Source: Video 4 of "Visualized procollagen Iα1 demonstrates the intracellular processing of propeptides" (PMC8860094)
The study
The authors put fluorescent protein tags into the human type I pre-procollagen α1 chain, express it in cultured cells, and use live imaging, immunostaining and blots to study how procollagen is processed, transported and secreted. Procollagen carries a propeptide at each end, the N-propeptide and the C-propeptide, on either side of the collagen repeating domain.

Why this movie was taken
It compares the two propeptides in the same cells. NIH3T3 mouse fibroblasts express the GN-CC construct, with GFP in the N-propeptide (green) and mCherry in the C-propeptide (red). The repeating domain itself is not tagged here. Where both signals overlap, the merge looks yellow to orange. No drug treatment is mentioned. The movie is one merged field of many cells, with black bars at the sides, taken on a Zeiss LSM780 confocal microscope; the caption gives ×10. It has 67 frames; the frame interval, total duration and scale are not given, and no clock or scale bar is visible in the first and last frames.

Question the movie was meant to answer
Where in the cells are the N-propeptide and C-propeptide tags over time, and how do their distributions compare?

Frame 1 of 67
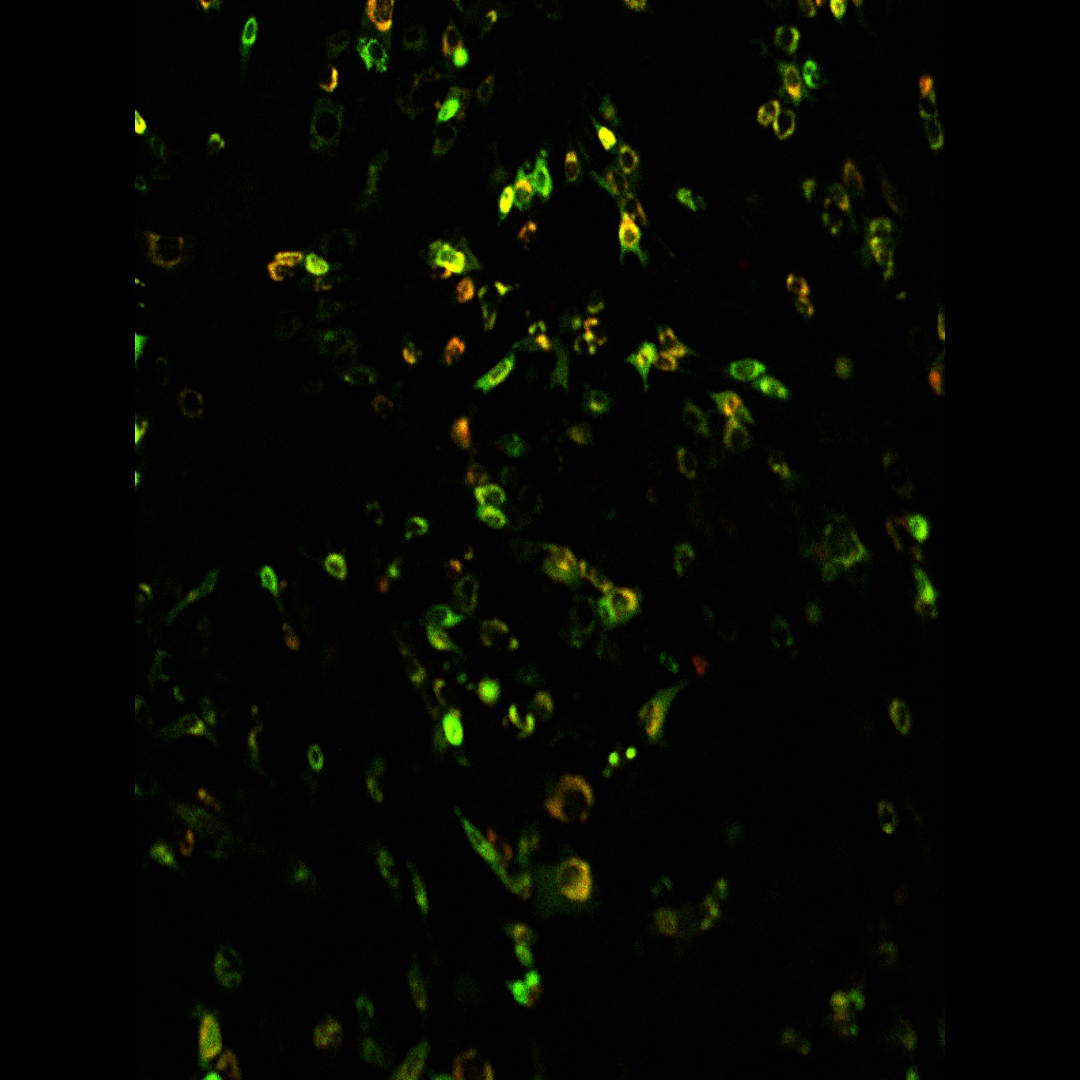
These NIH3T3 fibroblasts are making type I procollagen α1 chains with a reporter at each end: GFP marks the N-propeptide and mCherry the C-propeptide. From other work, the chains enter the ER, where the C-propeptides bring them together and the triple helix then folds toward the N-terminus. Procollagen passes through the Golgi to be secreted, and separate proteinases remove the two propeptides, classically during or after secretion. Tags that stay together are consistent with intact procollagen, while tags that part suggest cleavage and separate routes. The helical domain is untagged, so mature collagen would be invisible.

At the start, the cells already hold a sizeable intracellular pool, at very different levels from cell to cell. In many, both tags share a ring or crescent around an unlabelled nucleus, as expected for ER and Golgi. The match is incomplete: in several spread cells the N-propeptide tag fills the outer cytoplasm and processes, while the C-propeptide tag stays nearer the nucleus, and a few compact cells are rich in C-propeptide tag. Cleavage could explain this, but so could mCherry's slower maturation or GFP's dimming in acidic lysosomes. No labelled extracellular fibres are evident, though released propeptides would probably diffuse away into the medium.

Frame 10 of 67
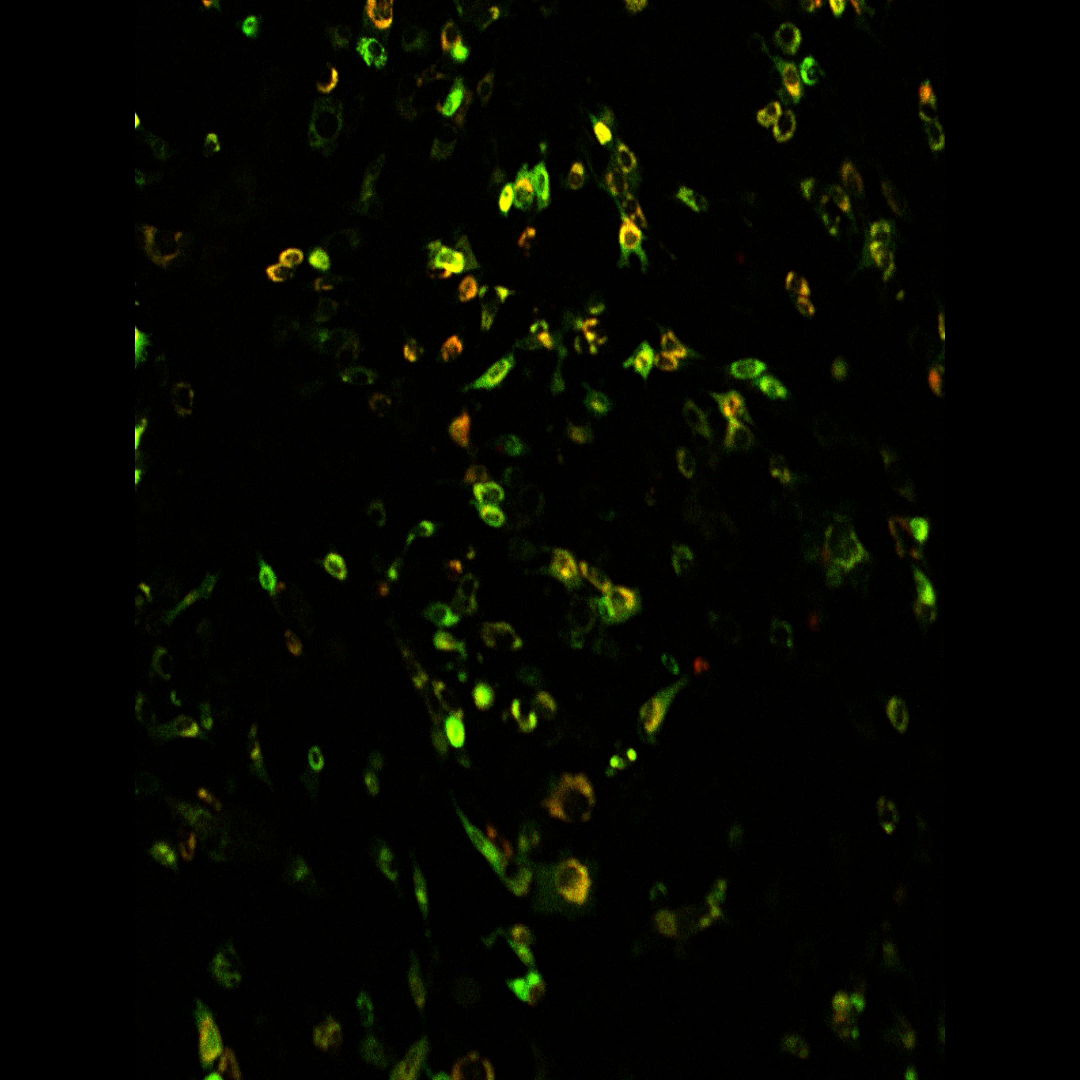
The fibroblasts keep the balance and placement of the two tags they began with while the total pools grow slightly, by about 6% for N-propeptide tag and 9% for C-propeptide tag. In the large spread cell low in the field, the C-propeptide tag still forms a compact perinuclear ring while the N-propeptide tag extends through the outer cytoplasm. Relative to N-propeptide tag, the C-propeptide signal is about threefold weaker there than in the ring. Cells rich in C-propeptide tag also stay that way. The separation therefore persists over these frames. Balanced synthesis and loss could maintain it, but with the frame interval unknown, slow turnover would look the same. Nor does persistence settle whether the tags have been cleaved apart or differ in maturation and stability.

The clearest changes are in cell shape. Near the upper left, a slender cell draws in its process and rounds up, and a touching pair resolves into two neat rings around separate nuclei. The pools move with the cells, presumably as the cytoskeleton repositions the ER and Golgi. Labelled extracellular fibres remain undetectable.

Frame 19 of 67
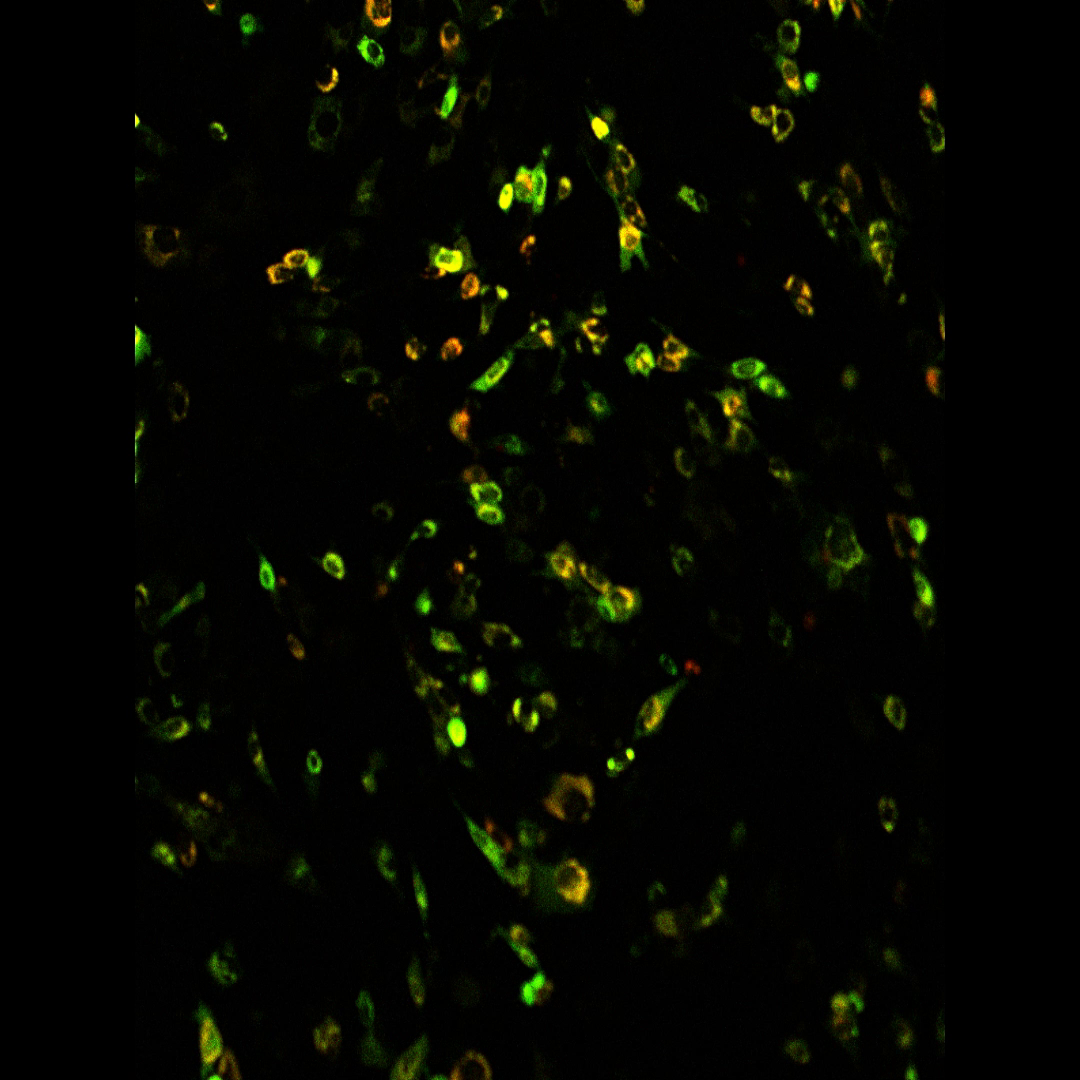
One rounded fibroblast loses nearly all its label within a single frame, while most others keep remodelling their shape and keep their tag balance. High in the field, a bright, N-propeptide-rich round cell pressed against a ringed neighbour is intact at frame 13. By frame 14 it has shrunk to faint, blurred patches in which weak C-propeptide and N-propeptide signals lie side by side. It probably detached and lifted out of the focal plane, or it burst; in either case the loss is not ordinary secretion, which would not empty a cell so suddenly. Its neighbour keeps its ring.

Near the centre of the field, a broad cell rich in N-propeptide tag contracts into a compact body by frames 13–14 and stays that way. The cell just below it goes the other way, changing from a rounded form to an angular one with pointed ends. Adhesion turnover and actomyosin contraction probably drive both changes. In each cell the N-propeptide tag stays dominant, so a change of shape does not by itself bring the two pools together.

The large spread cell low in the field still confines C-propeptide tag mainly to its perinuclear ring, with N-propeptide tag reaching farther out, although its visible outer zone is somewhat smaller. Small bodies dominated by C-propeptide tag also persist. No labelled extracellular fibres have appeared.

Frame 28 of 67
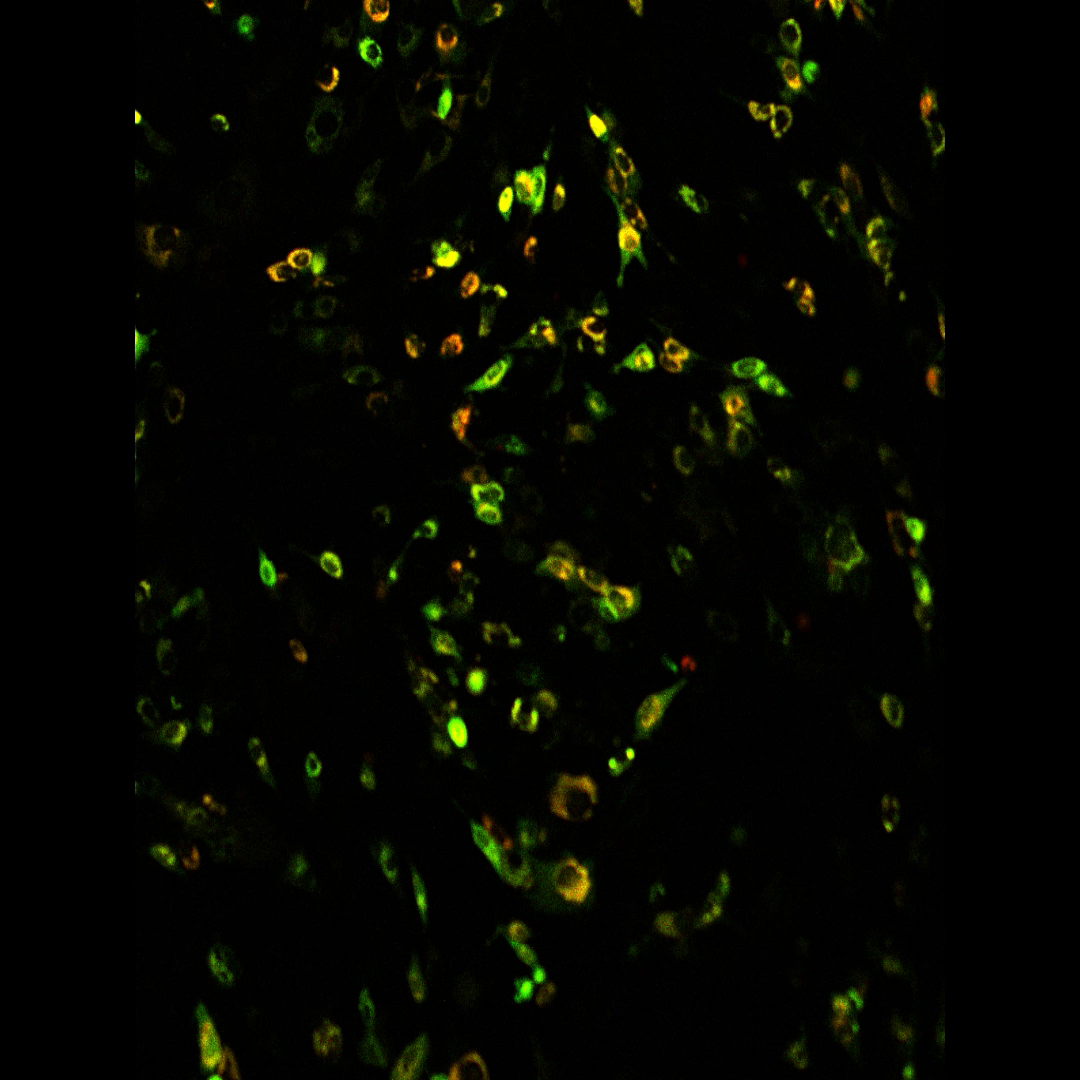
The fibroblasts go on extending and retracting processes, and the N-propeptide tag follows the extensions more visibly than the C-propeptide tag. In the upper centre, a cell at the lower end of a chain gradually draws its broad, forked base into a longer, thinner tail. N-propeptide tag marks the tail, while C-propeptide tag stays concentrated in the cell body. Nearer the middle, a ragged cell becomes triangular and sends out a point that also carries mainly N-propeptide tag.

N-propeptide material probably enters these processes in peripheral ER or carriers, perhaps after separation from the C-propeptide. However, a little mCherry in a thin process could fall below detection, so this is not proof of cleavage.

Elsewhere, to the right of the upper-left cluster, a bright lobed cell is losing the faint sheet at its edge, which carries both tags weakly. The sheet shrinks from frame 19 and is down to a few specks by frames 25–28. This could be a retracting margin, or a thin neighbour breaking up beneath it. A long N-propeptide-rich cell beside the large spread cell pulls in its tip. The large cell keeps its perinuclear C-propeptide ring, and no labelled extracellular fibres appear.

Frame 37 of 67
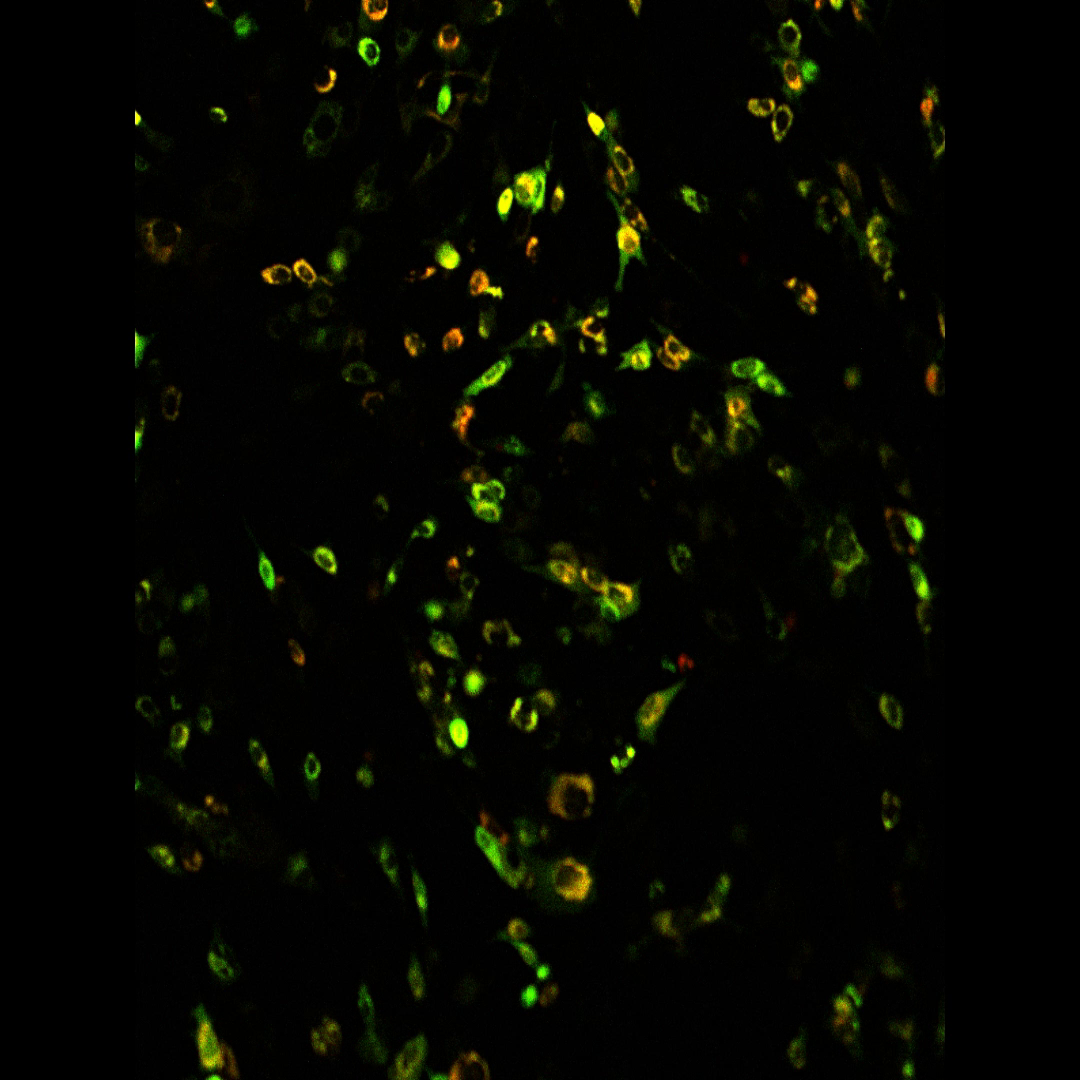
The fibroblasts keep reshaping and shifting against one another, and each still carries its own tag balance. In the upper-left cluster, two cells rich in C-propeptide tag, which were pressed together, move slightly apart and both keep perinuclear rings where the tags overlap. Their N-propeptide-rich neighbour moves away as a rounder body. Adjacent cells therefore hold different mixtures without visibly exchanging them, which points to differences in expression, processing or degradation within each cell.

To the right of this group, a lobed, bright cell rounds up early in the interval and remains compact. This could be loss of adhesion, stress or entry into mitosis; no division is visible. In the central cluster, one cell now shows a side process marked mainly by N-propeptide tag while its C-propeptide tag stays near the nucleus, repeating the earlier pattern in extensions.

The large spread cell keeps its C-propeptide ring, and no labelled extracellular fibres appear. Persistence alone still cannot distinguish cleavage from unequal reporter detection.

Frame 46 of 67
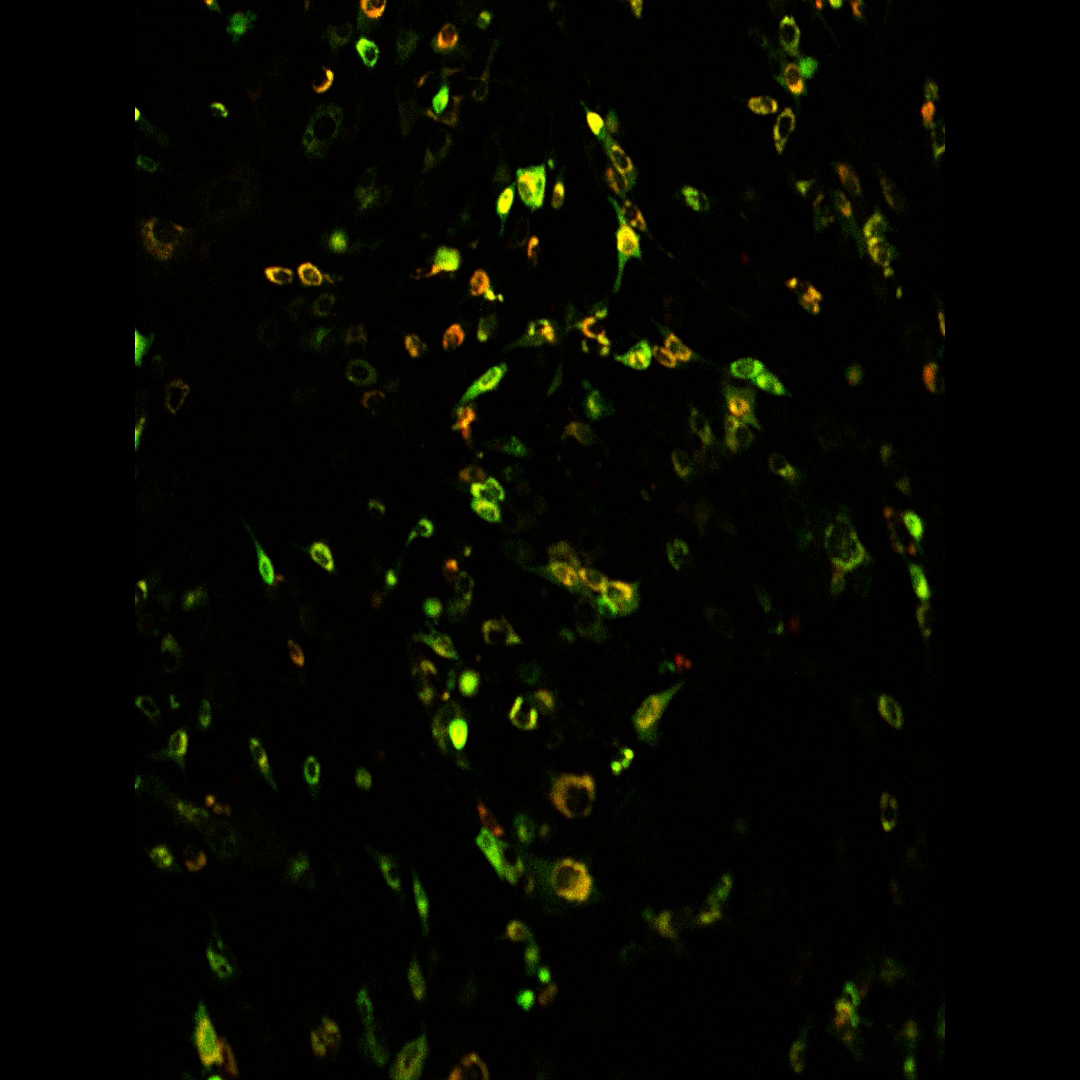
The fibroblasts continue local, cell-by-cell remodelling without changing how they partition the two tags. In the centre, the long N-propeptide-rich cell draws its lower end into a narrow tip that reaches the C-propeptide-rich cell beneath it. Neither cell visibly takes on the other's tag balance, so contact alone brings no detectable transfer. The tip carries mainly N-propeptide tag, again consistent with peripheral ER or carriers holding little detectable C-propeptide tag.

In the upper centre, a bright lobed cell gradually pulls in its margins and becomes a compact polygon, while the tailed cell to its right slims further, probably through actomyosin contraction and adhesion turnover. The round N-propeptide-rich cell keeps moving away from the C-propeptide-rich pair. The cell that rounded up earlier still has not divided, which weakly favours lost adhesion or stress over mitosis.

The large spread cell's perinuclear C-propeptide ring persists, with no labelled fibres outside cells. Cleavage and unequal reporter detection therefore remain unresolved.

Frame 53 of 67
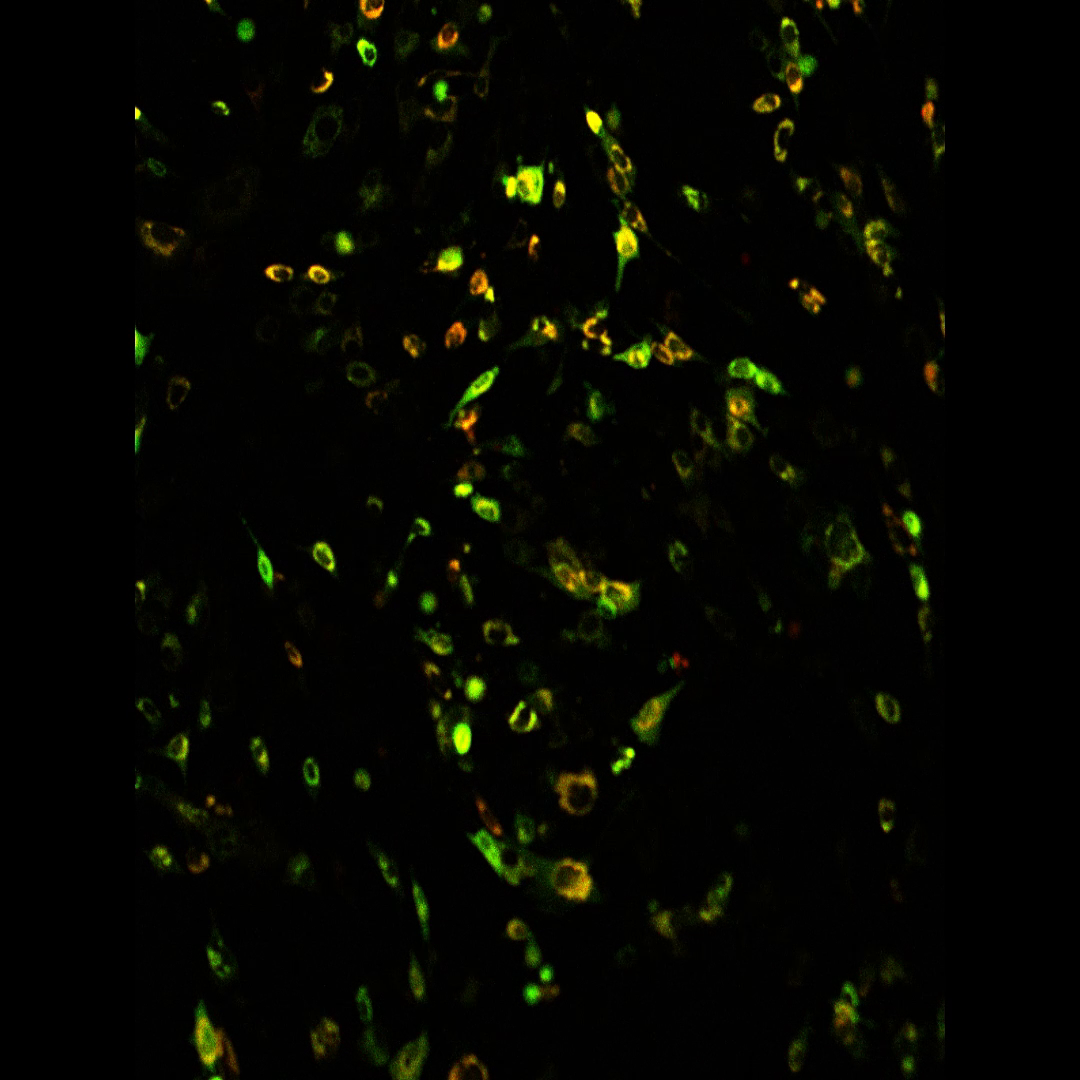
Three fibroblasts contract abruptly in this interval while the rest of the population changes little. In the central cluster, the upper cell of a touching N-propeptide-rich pair loses the clear ring around its nucleus between frames 48 and 49 and becomes a small, bright body, drawing away from its partner, which keeps its ring. In the upper centre, a tapered cell pulls in its tail and becomes a compact body against the polygonal cell. High in the field, an elongated N-propeptide-rich cell also shortens into a bright oval by frame 50. Lost adhesion with actomyosin contraction could explain all three. The first cell's marked shrinkage also suggests early death, but no definite fragmentation or division is visible.

Both tags look bright and largely overlapping in the first two bodies, probably because the cytoplasm is packed into a smaller, thicker volume. In the first cell the C-to-N signal ratio is nearly unchanged (about 0.62 before and 0.64 after), so the overlap does not show that the propeptides have rejoined.

The long central cell extends its N-propeptide-rich tip alongside the C-propeptide-rich cell below, still without visible exchange. The large spread cell keeps its perinuclear C-propeptide ring, and no labelled extracellular fibres appear.

